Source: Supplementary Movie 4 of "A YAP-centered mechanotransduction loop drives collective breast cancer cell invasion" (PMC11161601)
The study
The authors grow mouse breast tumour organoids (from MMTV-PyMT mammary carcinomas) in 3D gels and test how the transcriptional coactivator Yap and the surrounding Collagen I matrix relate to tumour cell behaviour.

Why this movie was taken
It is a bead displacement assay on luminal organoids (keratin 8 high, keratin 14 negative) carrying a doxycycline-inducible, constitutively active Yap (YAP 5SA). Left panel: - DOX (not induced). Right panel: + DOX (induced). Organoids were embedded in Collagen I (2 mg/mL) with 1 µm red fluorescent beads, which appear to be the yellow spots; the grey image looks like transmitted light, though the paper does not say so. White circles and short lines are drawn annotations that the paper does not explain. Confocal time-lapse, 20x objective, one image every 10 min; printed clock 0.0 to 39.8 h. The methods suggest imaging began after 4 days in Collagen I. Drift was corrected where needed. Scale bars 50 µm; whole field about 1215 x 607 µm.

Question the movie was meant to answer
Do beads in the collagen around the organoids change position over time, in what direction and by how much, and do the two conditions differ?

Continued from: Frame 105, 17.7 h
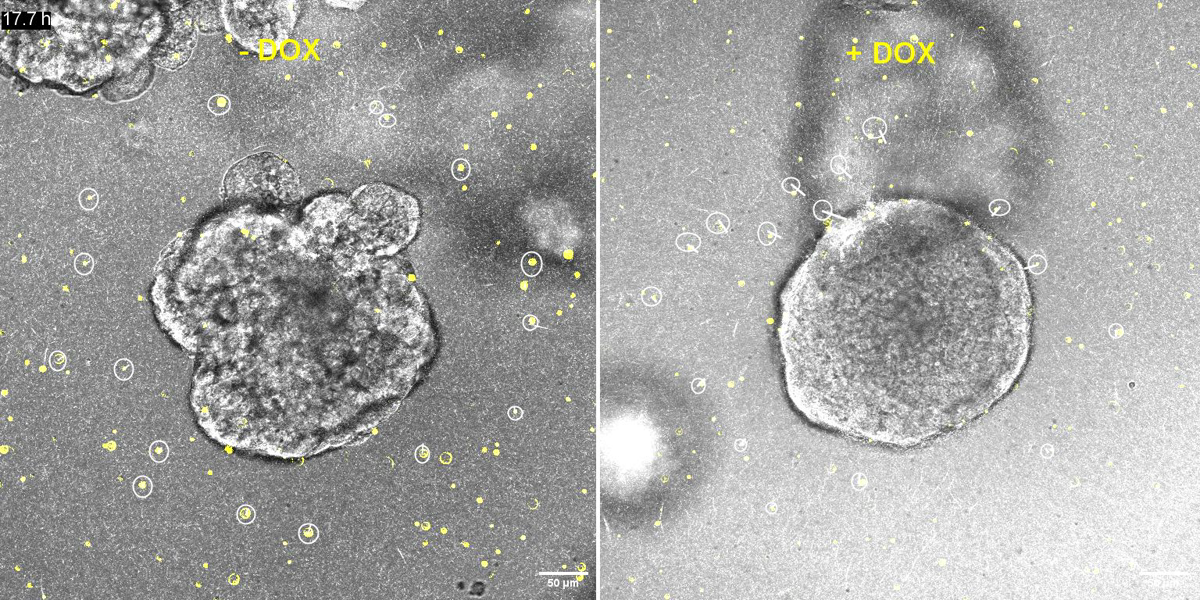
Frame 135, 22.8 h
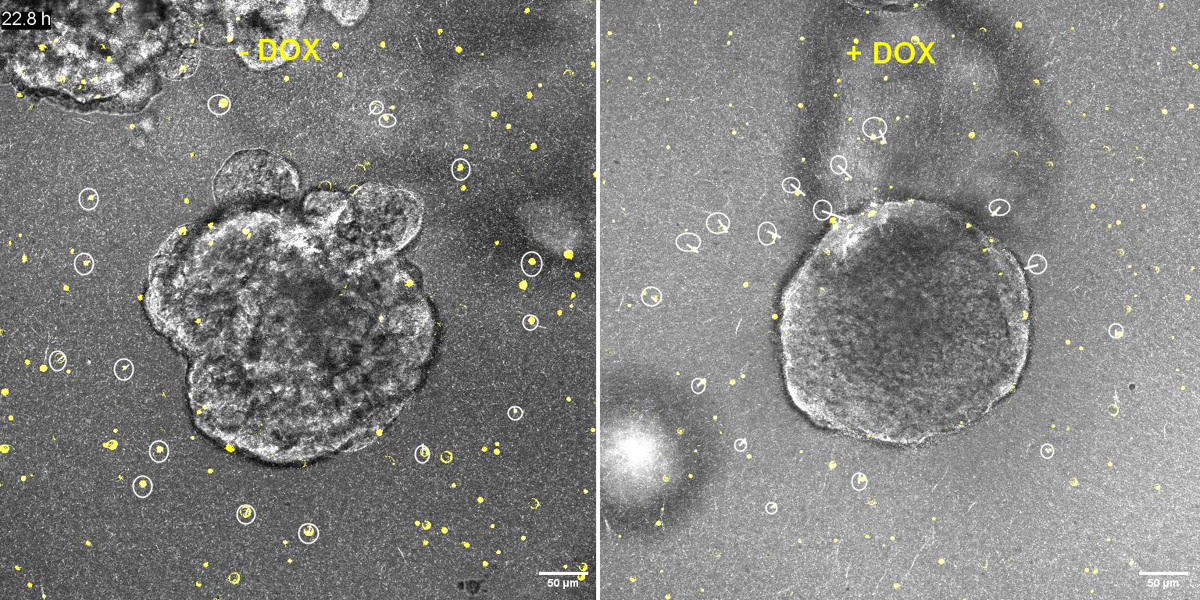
The Yap 5SA organoid now contracts collagen around most of its circumference, while the uninduced cells mainly reorganise their own tissue. With gel-wide drift removed, beads within about 225 µm of the induced organoid's centre go from a median of roughly 2 µm inward to 4 µm over these five hours. The gain of some 2 to 3 µm appears to the left, below and at the upper right as well as at the upper left. The organoid keeps its width, so its cells must be drawing fibres in without the tissue shrinking, probably through integrin-linked actomyosin tension.

In the uninduced organoid the attached cluster broadens by about 6 µm, mostly in the first three hours, continuing its slow spreading along the parent; new adhesion or growth could drive this. The upper-left lobe creeps several micrometres outward and reaches a bead that barely shifts. The cells may be sliding past that fibre, or the bead may lie at another depth. Beads overlying the lobe separate and shift toward its outer edge, so moving cells probably carry them; they do not report gel strain. Surrounding gel beads gain only about a micrometre inward.

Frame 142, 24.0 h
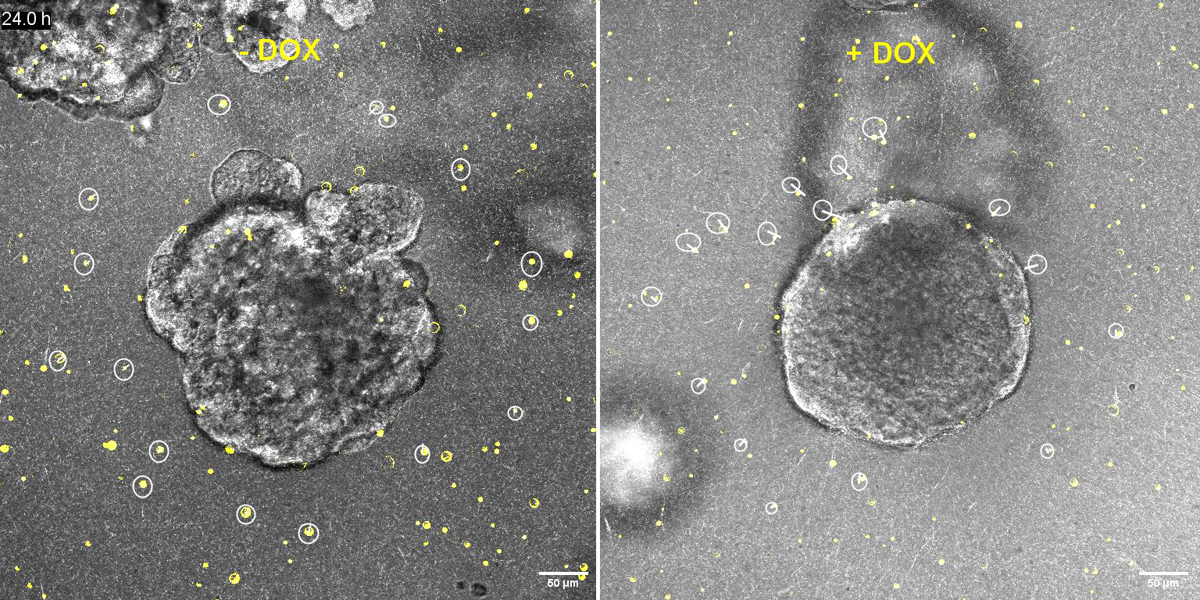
The uninduced luminal cells make a small local change while their collagen stays nearly still. Just below the outer upper-right bud, a low bulge becomes visible at the organoid margin over the first 40 minutes or so and then persists, sharpening the notch beneath the bud. Local cell crowding or intercalation could push out a bulge this size. However, nearby bead profiles open into rings over the interval, so it may partly be tissue from another depth coming into view. The attached cluster changes its width by no more than a few micrometres. The circled beads hold position, again consistent with little net load on the gel.

The Yap 5SA organoid keeps its diameter and bright upper-left flank, and the beads it has drawn in keep their inward positions, with a further gain of about a micrometre or less. That is the slow pace of the preceding hours: contraction continues too gradually to stand out within little more than an hour, and the network does not recoil.

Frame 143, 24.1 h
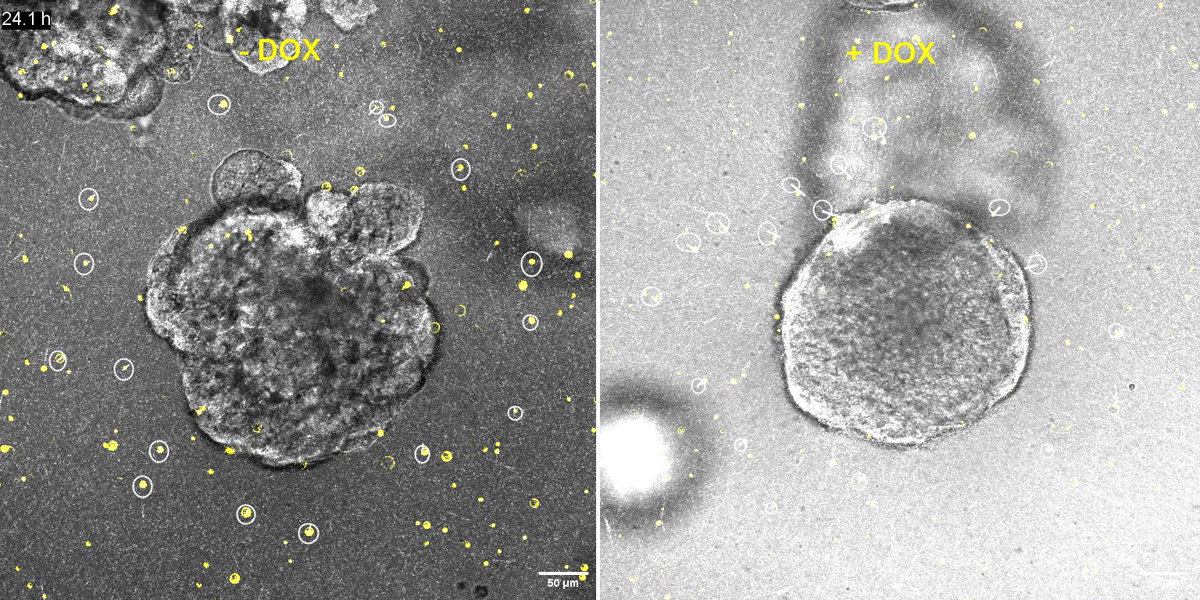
Neither organoid measurably changes its shape or its load on the collagen in this ten-minute step. Beside the right flank of the Yap 5SA organoid, the beads that can still be followed, including one against its margin, hold position to within about a micrometre, and the tissue edge stays where it was. The cell-free gel brightens sharply, so the fading of beads farther out is lost contrast, not matrix breakdown. Beads drawn inward earlier do not recoil, compatible with steady tension balanced by the network or with deformation that has set; the window is too short to register the slow pulling of recent hours.

The uninduced luminal cells keep their left cleft, attached cluster and the low bulge beneath the outer upper-right bud, while the circled beads stay put. The cluster and inner bud look crisper, probably through a small focus change. The bulge's persistence through that change modestly favours real tissue there, but does not show whether crowding or intercalation formed it.

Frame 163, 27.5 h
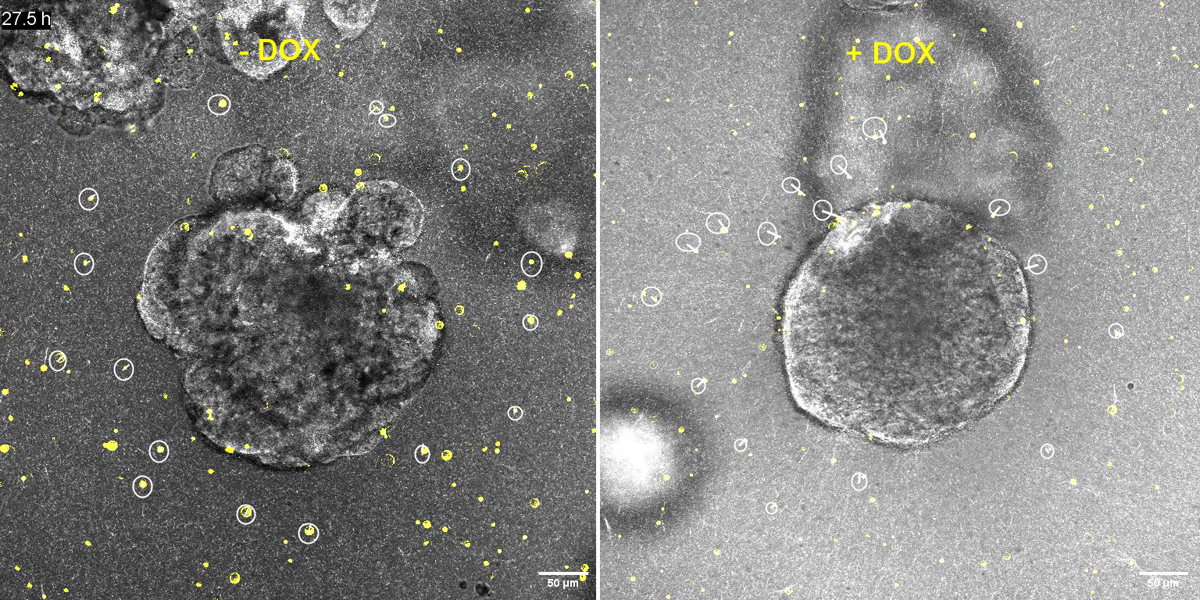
The uninduced luminal cells are slowly expanding the edge of their organoid, and at one site they now appear to push against their surroundings. The upper-left lobe extends several micrometres farther out over the left cleft, and the bulge below the outer upper-right bud becomes broader and rounder. Proliferation, or cell flow into these lobes with cortical tension rounding them, could explain this. A bead against the right margin shifts roughly 4 µm outward with the tissue, while its neighbour in the gel barely moves. Any push is thus very local, though the bead may also have changed depth or be riding on the cells. The right end of the attached cluster becomes a separate rounded lump, so cells there may be regrouping.

The Yap 5SA organoid keeps its diameter and goes on drawing collagen in. A bead at its upper right advances about 5 µm inward, and those at the upper left and below gain 1 to 2 µm. Faint streaks pointing toward the organoid begin to appear in the gel beside its left flank, probably collagen fibres turning into line with the pull, as in other mammary organoids, where bead displacement toward the cells accompanies fibre alignment (PMC8115695).

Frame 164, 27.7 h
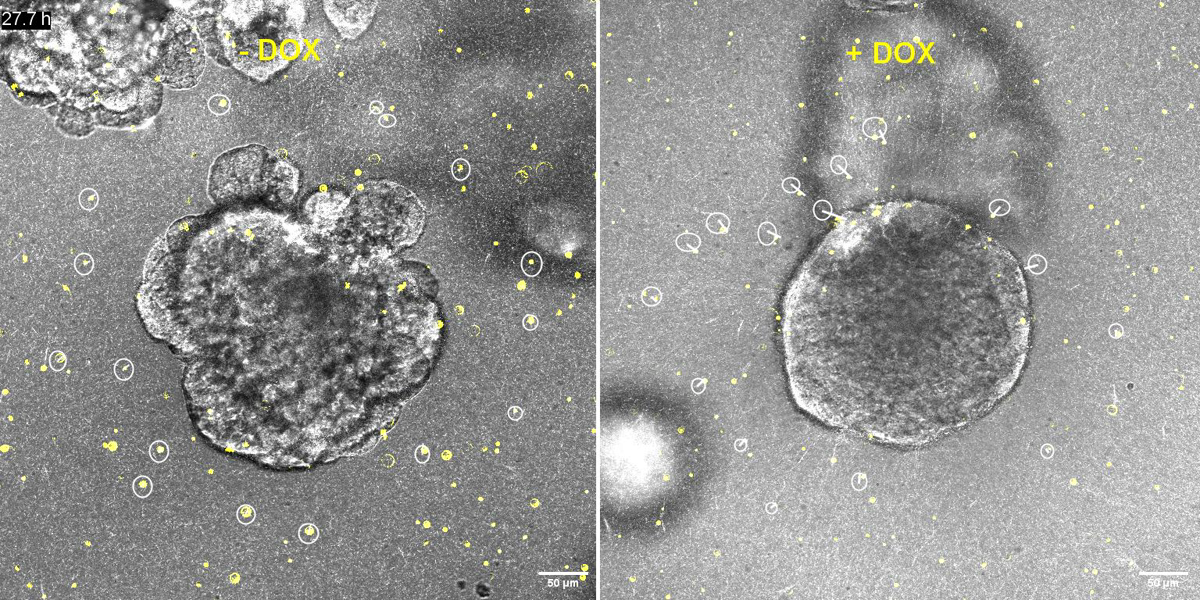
Neither organoid measurably changes its load on the collagen in this ten-minute step. Around the uninduced luminal cells, the circled beads hold position, and the bead that had shifted outward at the right margin stays there, so that displacement neither relaxes nor grows.

The uninduced tissue turns crisper and coarser together with a neighbouring organoid and the cell-free gel, so a focus and illumination change explains this better than junctional rearrangement. The sharper view shows a small notch dividing the upper-left lobe into adjoining rounded groups, probably cells held together by local adhesion and cortical tension. The attached cluster now has a more continuous outer contour, with a furrow inside it. My 27.5 h description of its right end as a separate lump was therefore probably too strong; two adhering groups fit better.

The Yap 5SA organoid keeps its diameter and bright upper-left flank, and the beads beside it that can be followed stay put. Slow traction remains untested at this interval.

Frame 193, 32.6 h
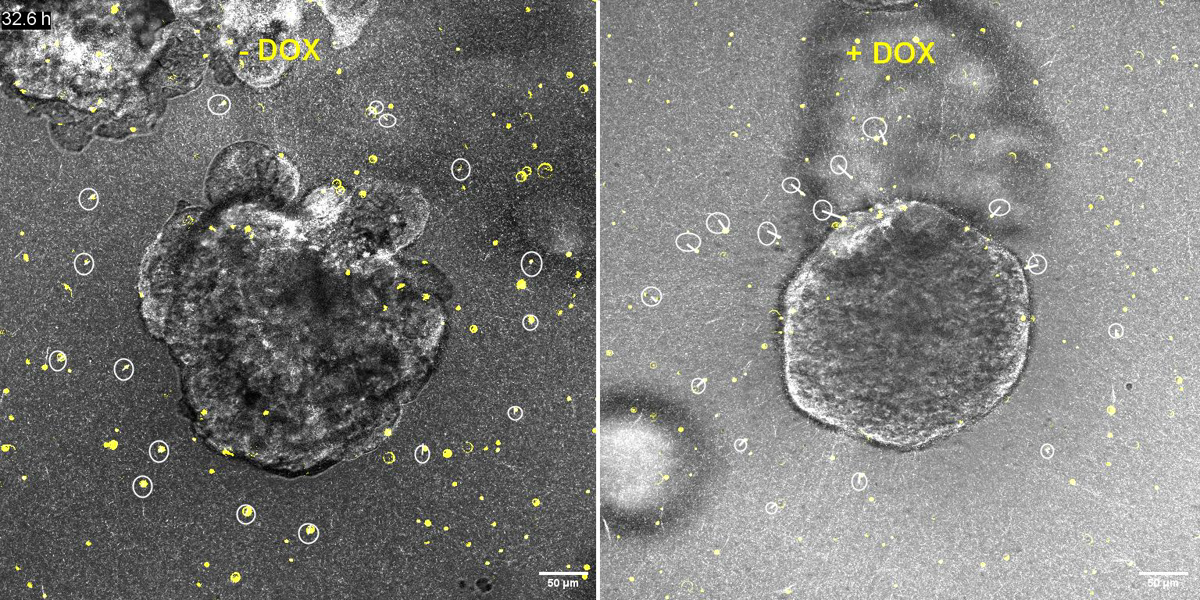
The uninduced luminal cells keep enlarging and reshaping a cohesive mass that loads the gel little. Over five hours the lower margin advances several micrometres, the bulge beneath the outer upper-right bud reaches farther out, and tissue partly fills the left cleft. Proliferation or cell flow under cortical tension could drive this, though no division is resolved. The attached cluster rounds into one smoother dome and its internal furrow becomes hard to see, so its two groups may be merging; changing focus could also hide the furrow. Most circled gel beads creep inward by about a micrometre or less.

The Yap 5SA organoid keeps its diameter but becomes more angular: its upper-left flank straightens and its top narrows to a blunt point. Beads on the upper-left side move a further 2 to 3 µm inward and several reach the ends of their lines; those below gain almost 2 µm. The gel beside the left flank becomes visibly streaked toward the organoid, which the gel beside the uninduced organoid does not. Sustained traction probably reorients the collagen fibres there, and anchorage to these taut fibres may be what straightens the flank.

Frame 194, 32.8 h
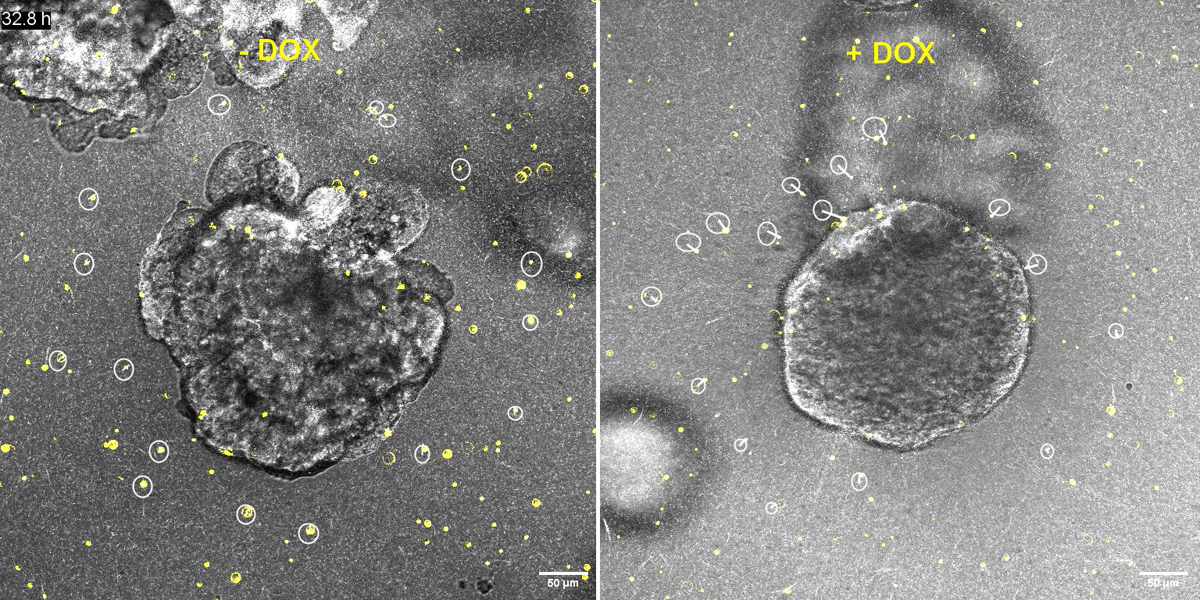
Neither organoid measurably changes its load on the collagen in this ten-minute step. Around the uninduced luminal cells, the circled beads keep their positions, as do the beads overlying the bulge below the outer upper-right bud. Several bead profiles beside the lower right margin widen or break up without their centres moving, while tissue and gel texture shift together, so focus and illumination changed rather than cell junctions.

The sharper view shows the bulge as a distinct rounded lobe, set off from the main mass by a dark boundary, with its outer edge where it was. This supports a real, cohesive group of cells there, probably rounded by local adhesion and cortical tension, though its origin by growth or cell flow remains unresolved.

The Yap 5SA organoid keeps its diameter and straightened, bright upper-left flank, and beads that can be followed beside its right flank stay put. Its top looks slightly less pointed, so the narrowing I noted at 32.6 h may partly reflect the optical section.

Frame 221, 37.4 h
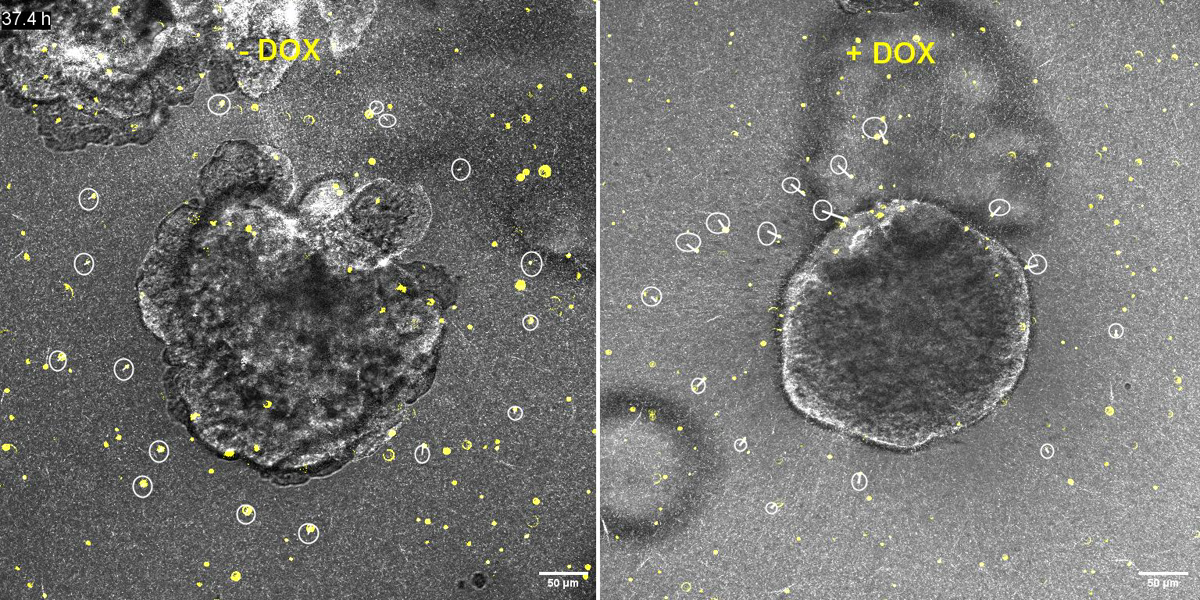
The uninduced luminal cells are spreading outward as a cohesive sheet, and their margin is turning from smooth to finely scalloped, as at the edge of the neighbouring uninduced organoid. The lower edge advances roughly 5 µm, low cell-sized bumps appear along it and below the left cleft, and the attached cluster leans several micrometres toward the upper-left lobe. Edge cells are probably bulging or crawling while held by their neighbours, though growth may contribute; none detach. A bead overlying the lower tissue shifts about 10 µm inward, mostly within the first two hours, so moving cells probably carry it. A gel bead near the lower right margin moves about 3 µm inward; most others gain a micrometre or less, so these cells load the gel only weakly.

The Yap 5SA organoid keeps its diameter and smooth, angular outline. Most beads around it have stopped advancing and sit near the organoid-facing ends of their lines; only the one at the upper-left margin and those just below still gain 1 to 3 µm. Its pull has probably come close to balance with the stretched, aligned collagen, whose streaks persist beside the left flank.

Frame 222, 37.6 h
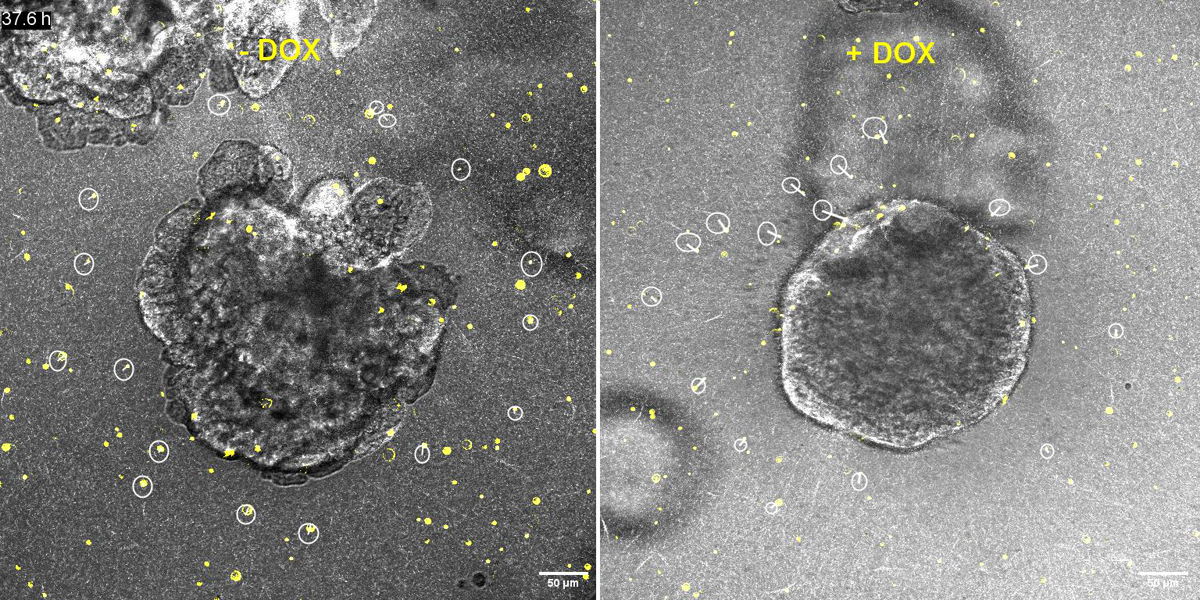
Neither organoid measurably adds to its load on the collagen in this ten-minute step. Beads beside the right flank of the uninduced organoid stay within about a micrometre, and its scalloped lower margin and right-hand bulge persist. The edge cells therefore keep their outward shape, while the coarser interior probably reflects focus rather than rearranged junctions.

Several circled beads below and to the right of this organoid sit along short drawn lines, roughly 5 to 8 µm from the circle centres and partly toward the tissue. Part of that is a shift of about 3 µm shared by beads on every side, which cannot be contraction; what remains, mostly 1 to 4 µm inward, suggests that uninduced luminal cells also pull slightly on the gel.

The Yap 5SA organoid keeps its diameter and angular outline, and the beads it has drawn in stay near their line ends. Its lines are longest at the upper left, up to about 27 µm. A shared shift of about 4 µm lengthens them there, so traction is stronger at that site but less one-sided than the lines suggest: beads at the upper right and below have also moved about 10 µm inward.

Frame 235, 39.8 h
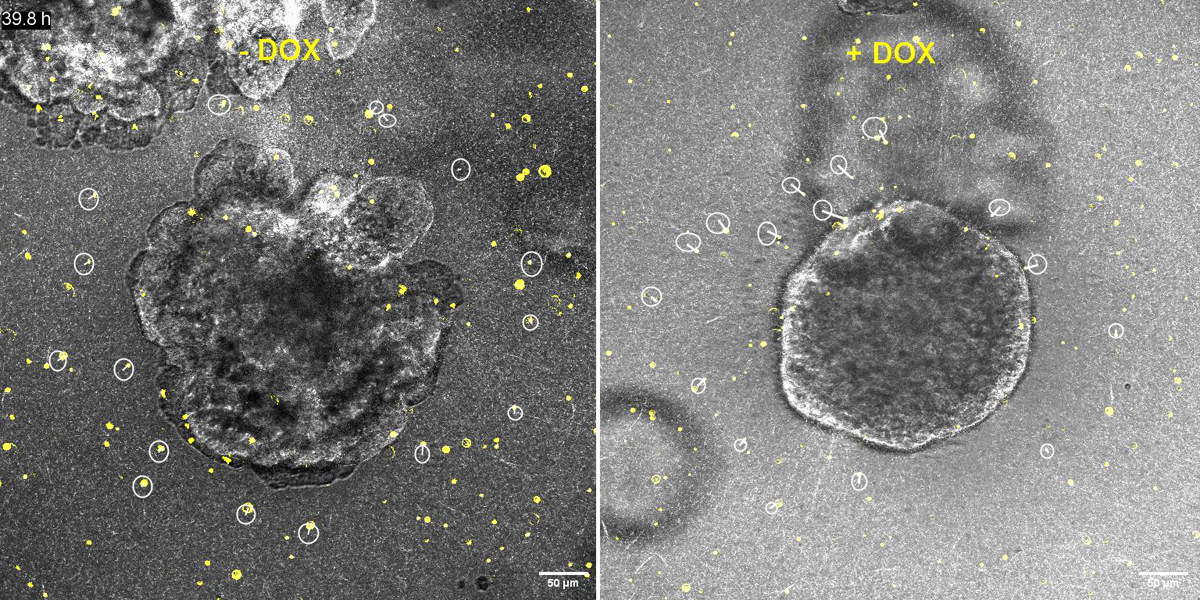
The uninduced luminal cells keep spreading as a cohesive, scalloped edge. The upper-left lobe advances roughly 5 to 8 µm, mostly within the first hour or so, and closes in on the attached cluster, whose right part broadens into a smooth cap. Edge cells are probably crawling or bulging while junctions hold them together; growth may contribute, but none detach. A bead over the lobe shifts to its junction with the cluster, probably carried by moving cells. In the last hour or so, gel beads below the organoid move about 3 µm toward it, some 2 µm beyond the drift of the gel, so the spreading lower edge may now be pulling on fibres.

The Yap 5SA organoid keeps its diameter and smooth, angular edge, with no further bead movement resolved, so its contraction has levelled off. Allowing for gel-wide drift, net inward displacement is about 19 µm at the upper-left margin, and about 10 µm at most other nearby upper, upper-left, upper-right and lower sites, against a median near 3 µm without DOX. That fits slow Yap-driven contraction through collagen, without invasion. An out-of-focus organoid above could add to the upper-left displacement, and one organoid per condition cannot establish the difference.

